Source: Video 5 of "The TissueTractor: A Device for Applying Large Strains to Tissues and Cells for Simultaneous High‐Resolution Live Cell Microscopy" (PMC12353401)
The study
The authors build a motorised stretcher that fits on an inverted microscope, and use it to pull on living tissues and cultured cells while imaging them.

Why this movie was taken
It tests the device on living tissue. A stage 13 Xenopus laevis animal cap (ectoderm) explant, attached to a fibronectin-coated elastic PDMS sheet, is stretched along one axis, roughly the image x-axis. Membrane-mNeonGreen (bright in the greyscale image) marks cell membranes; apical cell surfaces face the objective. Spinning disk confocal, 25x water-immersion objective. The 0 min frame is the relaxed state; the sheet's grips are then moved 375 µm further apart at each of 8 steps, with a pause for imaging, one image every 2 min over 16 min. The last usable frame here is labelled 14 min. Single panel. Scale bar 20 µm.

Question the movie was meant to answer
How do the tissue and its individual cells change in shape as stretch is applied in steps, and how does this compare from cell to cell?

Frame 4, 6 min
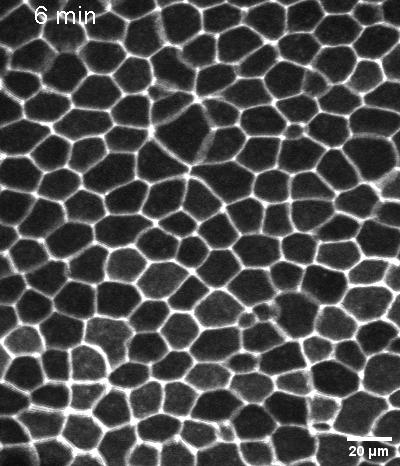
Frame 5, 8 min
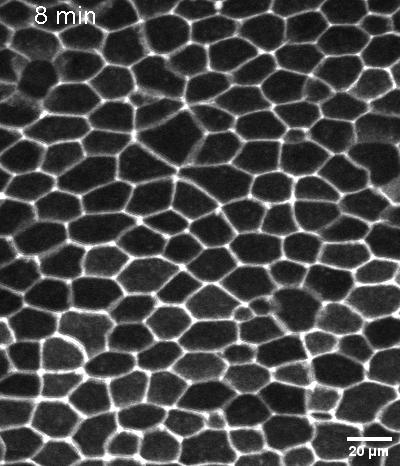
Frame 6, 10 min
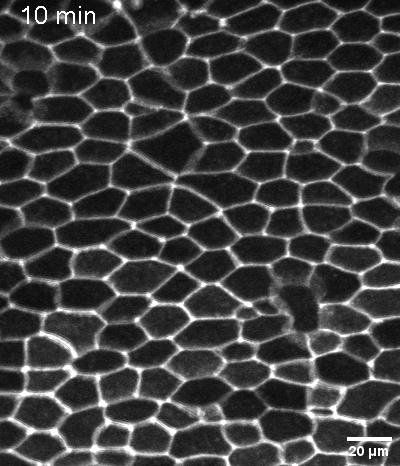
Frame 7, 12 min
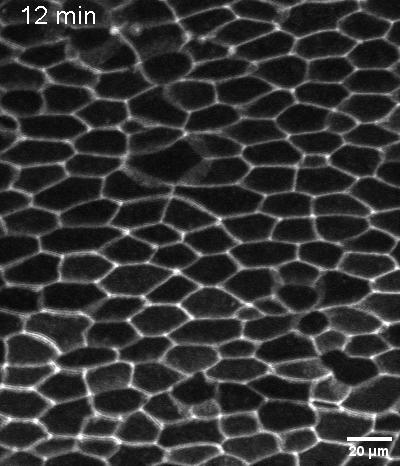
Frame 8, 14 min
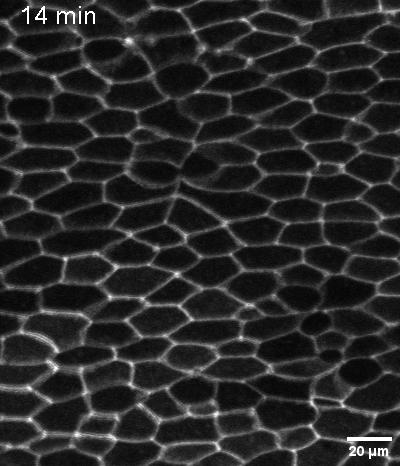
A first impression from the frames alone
Some daughters separate across the pull, after the mother grew taller against the imposed strain. Around these two cells the tissue lengthens and narrows, yet the mothers shorten along the pull, grow across it, and give profiles stacked across the pull. The diamond-shaped cell's daughters instead lie along the pull. Division along the long cell axis is well established, and stretch would normally predict alignment with the pull. The across-pull shape could be anaphase elongation along a spindle set before the strain, or active shape change that overrides it. The second option would mean dividing cells escape the tissue's shape cue.

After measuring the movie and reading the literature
Stretched cells divide near their own axis
In frog skin tissue pulled sideways, two of four dividing cells split mostly across the pull, and all four split within about 20 degrees of the direction their own outline last pointed, a rule already known for this tissue.

The cause cannot be tested in this movie: there is no spindle marker, no z-stack, and one image every 2 min. One test I could add came out against a purely passive account, and is given below.

The observation holds. Of four divisions that could be measured, two put their daughters mostly across the pull. The cell beside the tiny apices (A) narrows from 43 to 38 px and grows from 41 to 46 px between 8 and 10 min, forms a waist and divides 61 degrees from the pull. The upper-left cell (B) divides at 53 degrees, though its lower daughter is tiny and at the image edge. Their change against the pull exceeds that of all 103 background profiles in that step. The diamond cell (C) divides along the pull and a fourth cell (D) obliquely.

The stronger reading, that dividing cells escape the shape cue, is not needed. All four divide within 20 degrees of their own last outline, two of them within 10. A and B began with long axes across the pull, so they had little reason to divide along it. C was turned by the pull from 69 to about 10 degrees and divided at 8.

Several measurements cut the other way. The last outline beats the unstretched one in only two of four cells; three of four (A, B, D) divide within 10 degrees of the unstretched axis, and D is 19 degrees from its stretched one. Among background profiles that began across the pull like A, none of 16 still traced at 8 min stayed more than 45 degrees from it, and none of 13 like B; A and B both did. B also grew taller against the pull a frame before any waist was visible. A lies near its local strain prediction (128 against 140 degrees), but B does not (56 against 14). Early anaphase, a stiff mitotic cortex, or an axis fixed before strain could each explain this.

The source paper marks dividing cells in Figure 3D and excludes them from strain analysis; I found no division angles in the text passages, Figures 3 and 4 or the supplementary text. Two other movies opened show no resolvable epithelial divisions.

The nearest paper, PMC6381790, reports in the same tissue on stretched PDMS that cells divide by their own shape both with and against the stretch. What is left is narrow: strain ramped during mitosis, and two cells that held their axis while similar neighbours turned. A spindle marker and many more cells would be needed. The main result is ordinary.

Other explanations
1. Axis set before or early in the pull (the reader's first option). For: 3 of 4 cells (A, B, D) match the unstretched outline within 10 deg; D goes from 171 back to 152 deg, near its original 153-154. Against: C is 61 deg off, though it divides later. Needs a spindle marker; not run. About 25%.
2. Active shape change or mitotic stiffness that resists the pull before anaphase (second option). For: A and B stay across the pull at frame 5 when no matched background profile does, and B reshapes against the pull a frame before its waist. Against: C and D turned with the pull (2 of 4); A is within 12 deg of its local-strain prediction; with 2 min sampling, early anaphase in B explains the same change. Resistance to strain would not by itself mean escape from the cell's own shape cue. About 15%.
3. The pull alone orients division. Only 2 of 4 (C, D) lie within 30 deg of it. Rejected as sole cue for these cells.
4. Profiles not sisters, or focus artefacts. A continuous waisted outline precedes both pairs; no z-stack exists. Under 5% for A, about 10% for B, whose lower profile is tiny and at the edge.

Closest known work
PMC6381790 (opened, passages), nearest: Xenopus laevis animal cap on stretched fibronectin-coated PDMS. Same: cells divide by own shape both with and against stretch; Fig. 3B (legend read, image not seen) is a cell shaped and dividing against it; 52% of 552 stretched divisions lie within 30 deg of the stretch. Differs: stage 10, single 35% stretch, shape measured before nuclear envelope breakdown, vertex-defined shape the best predictor. Left as new: strain ramped during mitosis, and two cells that kept an across-pull axis while matched background profiles did not.
PMC11165716 (opened, passages): Drosophila embryo; elongation falls in mitosis then rises at anaphase, and metaphase compression can reset the division axis. Different tissue, no device.
PMC12193269 (opened, passages): cultured cells; prometaphase axis predicts spindle orientation better than interphase axis. It cites a 2024 bioRxiv preprint (Tarannum and others, anisotropic tissue stretch and NuMA) that I could not find in PMC and have not read; it may be closer.
PMC13691091 (opened, passages): divisions follow the principal stress axis; other systems.
PMC7521479 (abstract only): interphase-axis orientation through rounding.

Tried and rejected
Watershed segmentation split stretched and mitotic cells and gave false axes; replaced by lumen thresholds checked by eye and by nine settings. My earlier statement that growth against the pull appears only at the waist step was wrong for B and is withdrawn: its frame 4-5 change is -0.16 with no visible waist. The local-strain prediction for B beyond frame 5 was dropped: 4 neighbours and a mis-matched step (0.73 along x); its frame 5 prediction rests on 7. The matched-background follow-up loses profiles at each step (23 to 16 and from 17 at the first step to 13) and excludes abrupt area changes, so its zeros are not exact. A possible fifth division near the top edge (time label, sloping membrane) and a right-edge cell were left uncounted. Vertex axes were hand-placed (jitter SD 5-14 deg). P about 0.002 (last outline) and 0.03 (unstretched outline) against random angles were unplanned, n = 4, and do not separate the two explanations.

